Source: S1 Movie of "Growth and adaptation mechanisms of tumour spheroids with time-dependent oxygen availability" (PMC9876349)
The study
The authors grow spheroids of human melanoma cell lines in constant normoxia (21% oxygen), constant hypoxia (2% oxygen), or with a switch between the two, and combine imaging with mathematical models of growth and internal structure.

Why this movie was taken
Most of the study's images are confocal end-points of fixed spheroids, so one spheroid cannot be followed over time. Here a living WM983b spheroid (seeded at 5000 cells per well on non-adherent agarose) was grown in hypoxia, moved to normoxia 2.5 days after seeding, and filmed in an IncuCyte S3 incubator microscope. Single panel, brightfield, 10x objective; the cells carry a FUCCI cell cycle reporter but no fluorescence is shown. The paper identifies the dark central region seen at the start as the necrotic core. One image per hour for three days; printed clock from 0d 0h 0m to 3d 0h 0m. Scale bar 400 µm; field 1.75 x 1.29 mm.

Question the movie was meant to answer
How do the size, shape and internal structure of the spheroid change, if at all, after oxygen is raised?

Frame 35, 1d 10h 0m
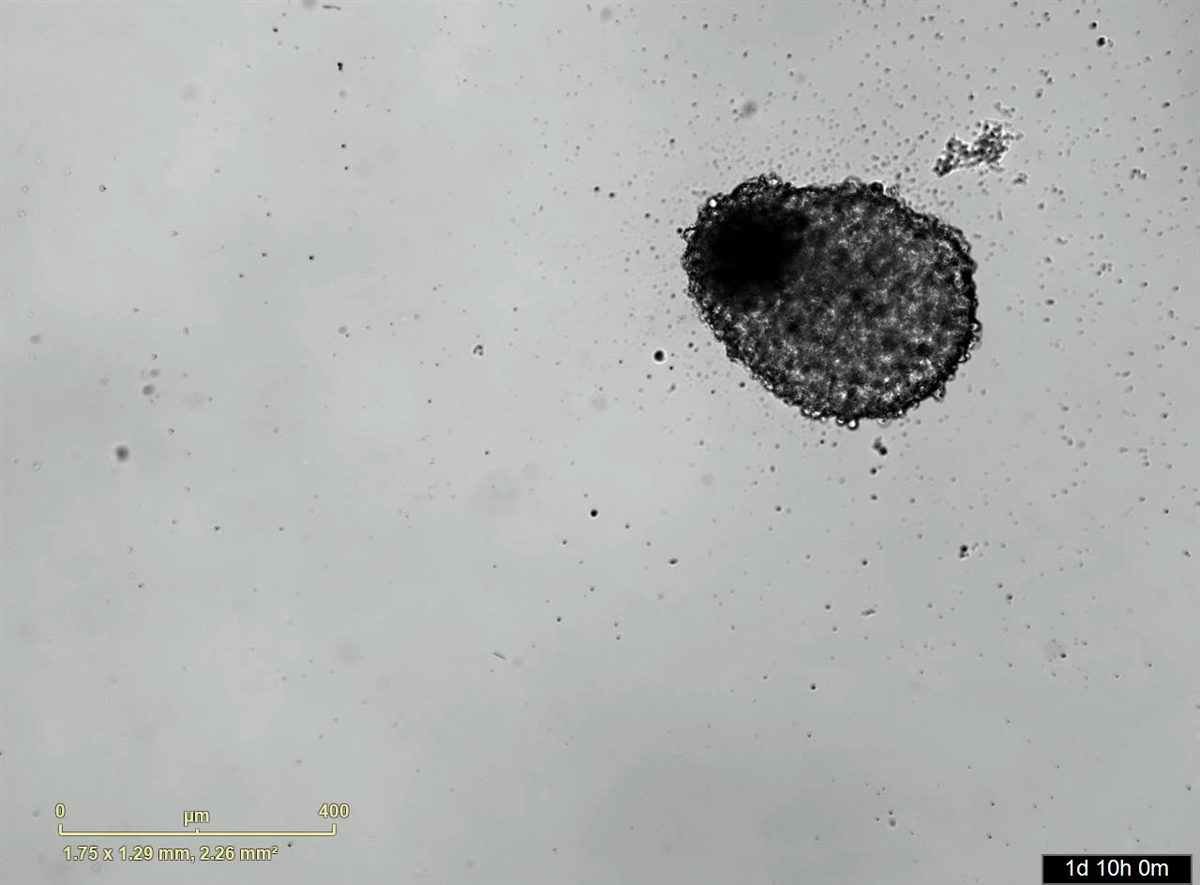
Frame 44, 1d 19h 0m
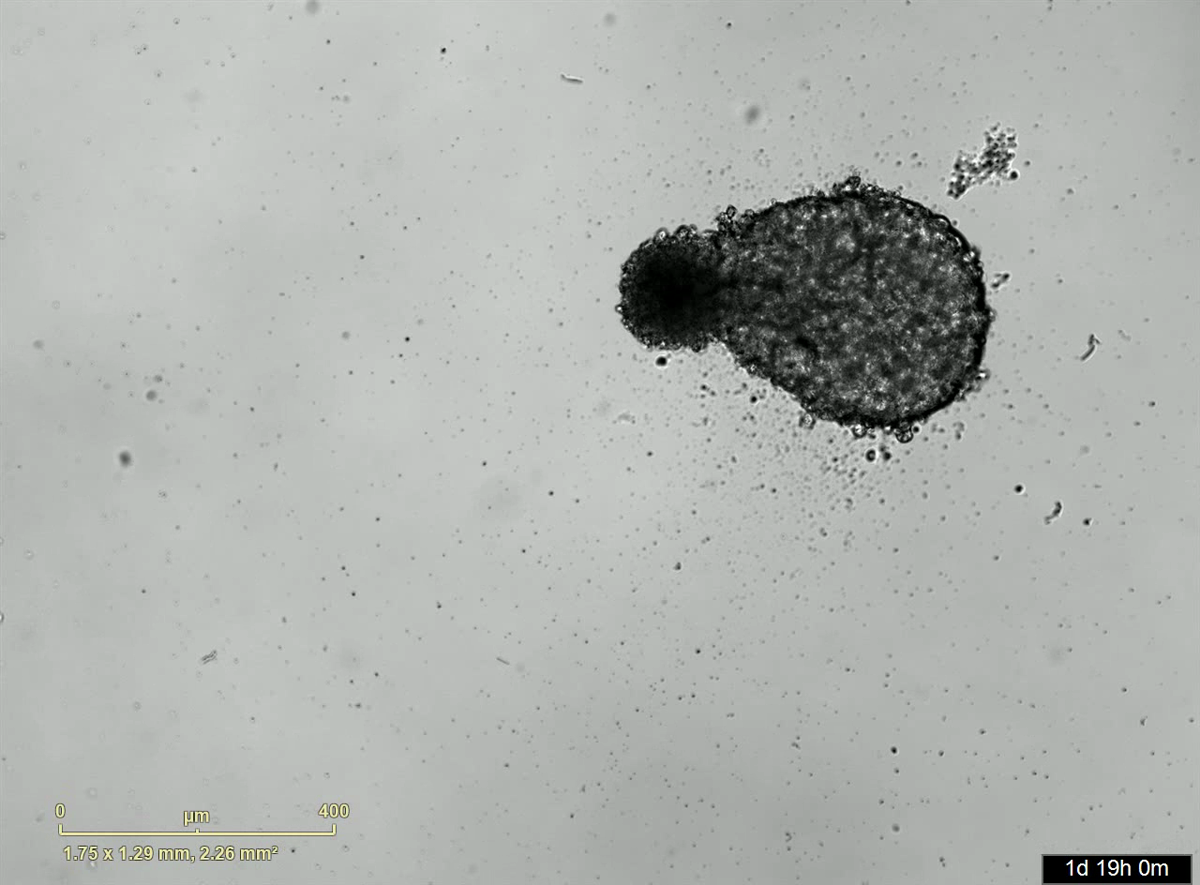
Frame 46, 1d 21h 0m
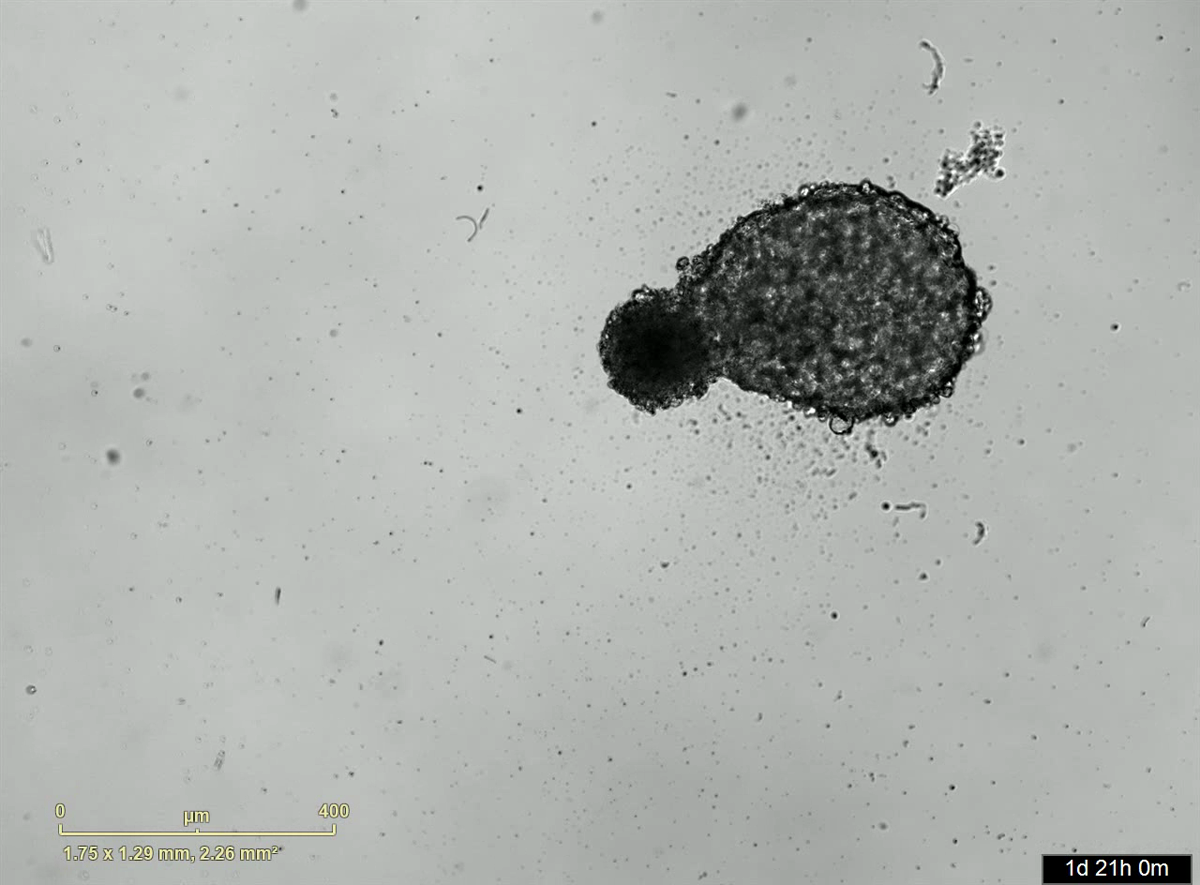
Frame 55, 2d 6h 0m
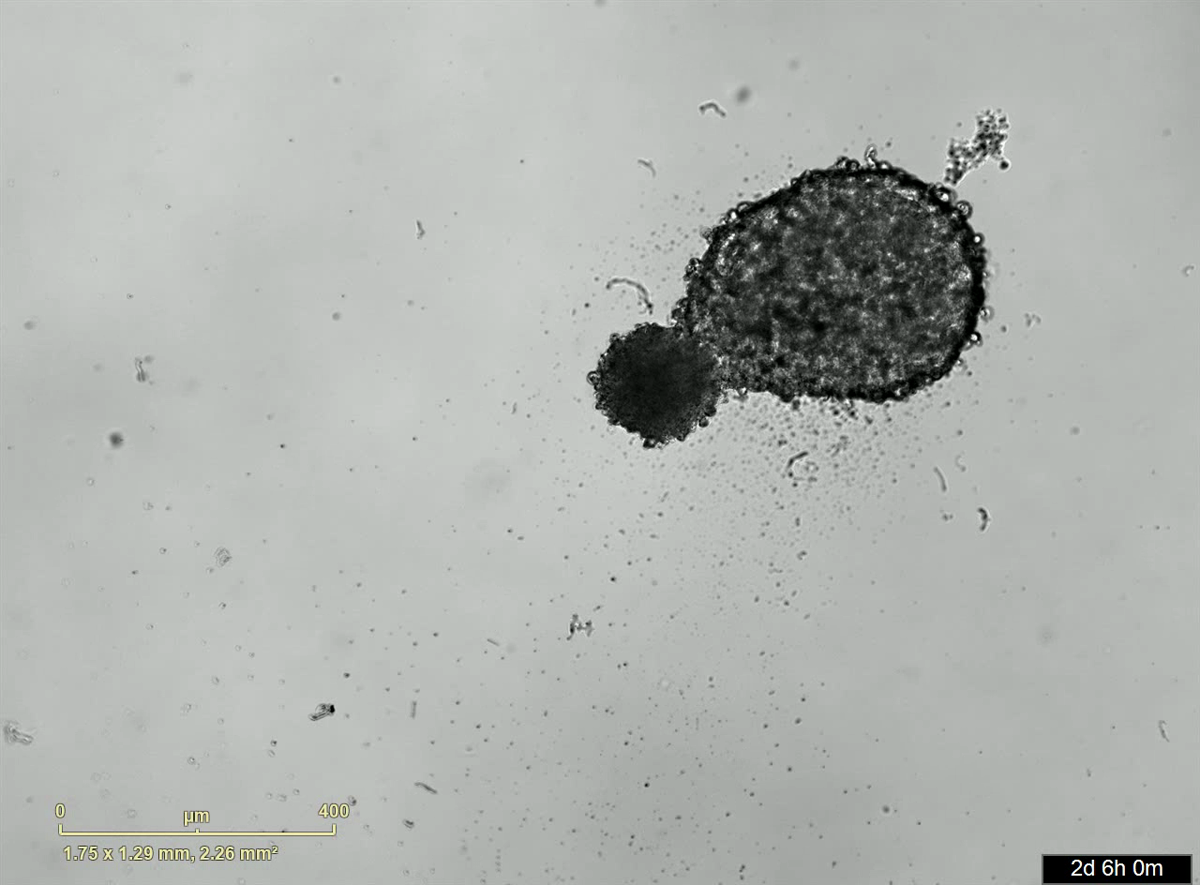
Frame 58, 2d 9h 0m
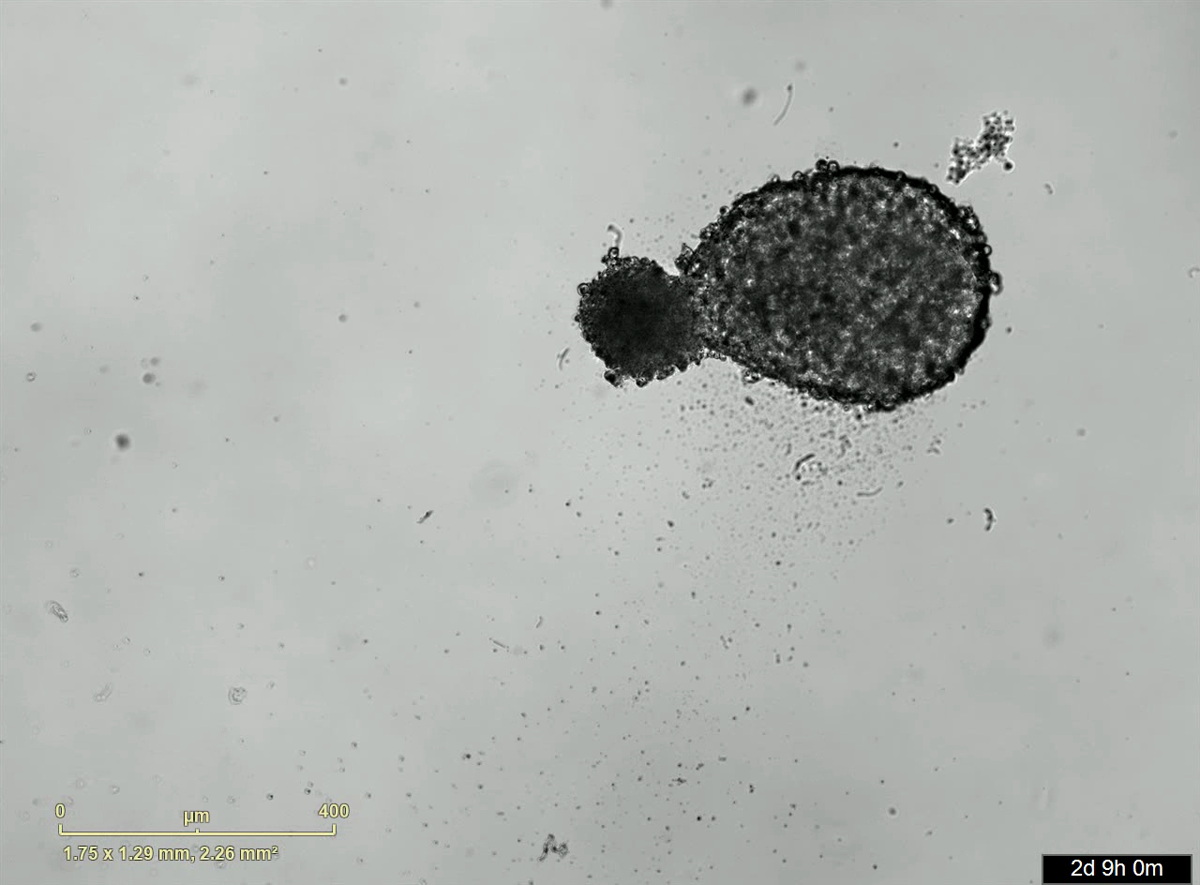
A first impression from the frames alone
The core is extruded as one coherent bud, mostly over half a day. Frames: after an ovoid phase until 1d 13h, notches deepen on both sides from 1d 14h. A lobe juts out by 1d 16h, and the neck narrows from about 180 to 150 µm by 1d 21h and 120-130 µm by 2d 6h. Total length rises from about 455 to 615 µm from 1d 10h to 2d 6h while the main mass stays near 340-360 µm wide. No burst of debris is visible. Inference: the thinned cover lets the living tissue round up behind the core, resembling dewetting or phase separation of two cohesive bodies. Extrusion as a unit differs from side-shedding of dark material reported for a WM164 spheroid in S3 Movie, so core cohesion may decide between expulsion and crumbling.

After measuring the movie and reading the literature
Tumour ball buds off its dead core whole
After oxygen is raised, the dark, presumably dead centre of the filmed melanoma ball is pushed out as one rounded lump over roughly half a day and stays attached by a thick neck, an exit the authors already report and show in several spheroids.

The cause of this event cannot be settled here: no stain, 3D image or force measurement exists for the filmed spheroid. What can be settled is what happens.

When oxygen is restored, the dark core of this one spheroid drifts aside and is then put out as a rounded lump. The observation holds. The spheroid stays about 450-460 µm long until frame 39, then reaches 494 µm at frame 40, 576 at 46, 602 at 50 and about 615 by 56, while the body stays about 340 µm wide. Three quarters of the lengthening takes seven hours and nine tenths takes eleven.

The lump is very probably the old core. The dark body can be followed hour by hour, and its pre-exit size, about 2.4 million cubic µm, matches the lobe's 2.1-2.7 million. Bright rounded cells edge the lobe, so a living skin is possible.

Some measurements go against a tidy account. Two neck methods disagree at first (about 168 against 200 µm), then agree on about 120-145 µm in frames 49-57, and on slight re-widening later. Debris rises at frame 29, when the spheroid flips and the WM164 well is disturbed too, and again modestly in frames 33-39. The lobe enlarges late.

Counts limit the claim. By eye, about 4 of 8 sister spheroids bud clearly by 72 h, 2 protrude and 2 retain the core; 0 of 8 re-oxygenated at 5.5 days bud. A slow exit with a thick lasting neck fits living tissue rounding up behind a cohesive core, but so could a core squeezed through a weak spot. A reviewer's 'bursting' fits less well here, and better for the WM164 spheroid, whose long axis goes from 506 to 685 µm in three hours with ragged outflow. That spheroid differs in line and size, so it cannot show that core cohesion decides the outcome.

The finding belongs to the source paper, PMC9876349. It says the core 'appears to have exited the spheroid as a single object', contrasts S2 and S3, and suggests adhesion changes and compound droplet models, with Fig 5K,L and Fig D as images. Supplementary tracking covers only the first day. Left over are the timing and the lasting attachment, which the Fig 1K schematic does not show: modest, and from one spheroid. Searches found no other core ejection; dewetting of double-emulsion drops is the nearest physical analogue opened.

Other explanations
1) Pressure rupture ('bursting', Reviewer 1), about 15-20%. Against: emergence takes 7-11 h without an abrupt debris burst. For: debris rises modestly in frames 33-39, and hourly frames cannot exclude a small early tear. It fits the single WM164 spheroid in S3 better: major axis 506 to 685 µm in frames 9-12, 3 h, ragged outflow.
2) Growth-driven squeeze of the core through a thin spot, about 20-25%. For: the spheroid enlarged before exit. Against: body width and apparent total volume (26.5-27.5e6 µm3, frames 33-41) are flat at onset.
3) The lobe is mainly living outgrowth, about 7%. Against: it is the tracked dark body with core-like volume and finer texture. For: bright rounded cells at its edge, and it lightens and enlarges later. No viability stain.
4) Rotation or projection artefact, under 3%. Turns occur at 28-29 and 59-61, but length rises steadily between with minor axis constant.

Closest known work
PMC9876349 (opened), the source, is nearest: same movie, same event, same WM164 contrast, droplet models named. Left as new: hourly timing, neck width and persistence of attachment, for one spheroid. PMC6189964 (opened, passages): double-emulsion dewetting, with partial and full separation set by three interfacial tensions; similar geometry, non-living. PMC10310642 (opened, passages): arrested cells or debris expelled from human blastocysts; different tissue and cause. PMC7455028 (seen only as an abstract opening): modelling of cell flow in spheroids. Eight searches gave no other necrotic-core ejection; they match titles and abstracts of open papers only. The old 'bursting' work cited by Reviewer 1 was not available to open.

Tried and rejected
Sudden release: rejected by the hourly length trace. Large debris burst tied to budding: not seen, though a modest rise precedes and overlaps onset. Rotation as the cause: rejected. A precise early neck width: withdrawn, as two methods differ (about 168 against about 200 µm). A fixed neck plateau: weakened by later re-widening. Automatic neck finding before frame 42 returned body widths and is not quoted; a check returned nothing and was rerun as; a check failed in several frames. S3 as a clean cohesion control: rejected, as line, size and speed differ.

